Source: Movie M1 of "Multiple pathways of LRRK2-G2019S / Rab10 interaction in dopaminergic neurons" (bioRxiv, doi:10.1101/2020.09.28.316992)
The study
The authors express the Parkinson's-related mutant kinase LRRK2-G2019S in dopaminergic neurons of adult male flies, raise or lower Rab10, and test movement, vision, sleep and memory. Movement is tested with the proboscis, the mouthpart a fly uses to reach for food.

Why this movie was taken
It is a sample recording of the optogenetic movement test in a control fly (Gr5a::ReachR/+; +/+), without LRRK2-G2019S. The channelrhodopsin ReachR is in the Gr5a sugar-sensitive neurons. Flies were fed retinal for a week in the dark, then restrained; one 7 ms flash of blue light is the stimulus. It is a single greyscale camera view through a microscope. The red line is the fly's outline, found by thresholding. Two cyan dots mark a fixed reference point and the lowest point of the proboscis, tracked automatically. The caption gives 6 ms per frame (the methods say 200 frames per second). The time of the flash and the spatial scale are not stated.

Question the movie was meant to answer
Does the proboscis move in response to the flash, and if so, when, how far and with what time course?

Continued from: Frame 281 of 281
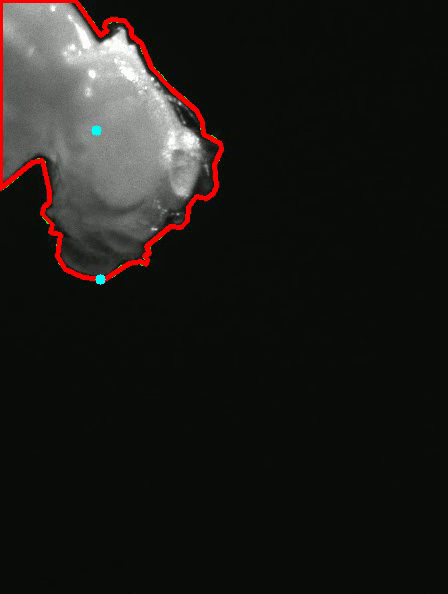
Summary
In this control fly, light replaces sugar. ReachR should depolarise the Gr5a neurons, whose signal crosses the subesophageal zone to motor neurons that move the proboscis; only the movement is visible. The proboscis stays folded until the probable flash at frame 80 (395 to 474 ms, at 5 or 6 ms per frame), and then for another 40 to 48 ms. The rostrum first swings out, carrying the folded distal parts down. From about 195 to 264 ms after the flash the haustellum turns forward, probably as its own extensors join. Downward reach peaks near 250 to 310 ms, and the forward swing is nearly complete by about 285 to 342 ms. Rostrum and haustellum then withdraw together: at any given tip height the rostrum lies almost where it lay during extension, while the haustellum starts farther forward and gradually folds back. About a fifth of the peak reach remains at the end, 1005 to 1206 ms after the flash. The head stays still, so this is probably the feeding reflex and not a general startle.

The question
Yes, the proboscis moves after the flash. Frames 80 and 81 show the probable stimulus, and frame 82 shows the proboscis still folded. Descent is first detectable at frame 88 and is plain by frame 96. The tip reaches about two thirds of an eye height below rest near frames 130 to 132, half of that remains at frame 183, and a fifth at frame 281. The movie answers clearly whether and roughly when the proboscis moves. It answers how far and how fast only partly: there is no scale, the frame rate is uncertain, the lowest point misses forward rotation and at times follows a small projection, and retraction is unfinished. One fly without a no-retinal control cannot prove that Gr5a drives the movement.

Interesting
1. The haustellum turns forward mainly after the rostrum has swung out (frames 119 to 137), so the proboscis returns by a more forward path than it took out. The order matches sugar-evoked extension, where separate motor neurons lift the rostrum and then extend the haustellum (PMC5315463). However, activating the rostrum's protractor motor neuron alone also extends the haustellum (PMC7316511), so coupling between joints could contribute. I am fairly sure of the order and the different return path, less of the cause. Silencing rostrum or haustellum motor neurons separately, with joint-angle tracking, would test this.

2. Withdrawal takes more than three times as long as extension; after a faster start it creeps, and the last interval speeds up slightly (frames 147 to 281). The whole movement lasts at least about 0.97 s, against a mean of 0.30 s for sugar-evoked extension in control flies of an earlier study (PMC5715132), though genotype, stimulus and perhaps the definition of duration differ. I am confident of the asymmetry; lingering ReachR current, persistent circuit activity or slow cuticle could each cause it. A faster-closing channelrhodopsin, brief sugar contact and motor-neuron recordings could separate them.

3. The haustellum never clearly straightens and the labellum never visibly spreads. A brief flash may recruit only part of the motor programme, although an edge-on view could hide spreading. I am moderately sure the extension is partial. Varying flash duration and intensity, with a second camera, would show whether fuller stages have higher thresholds.

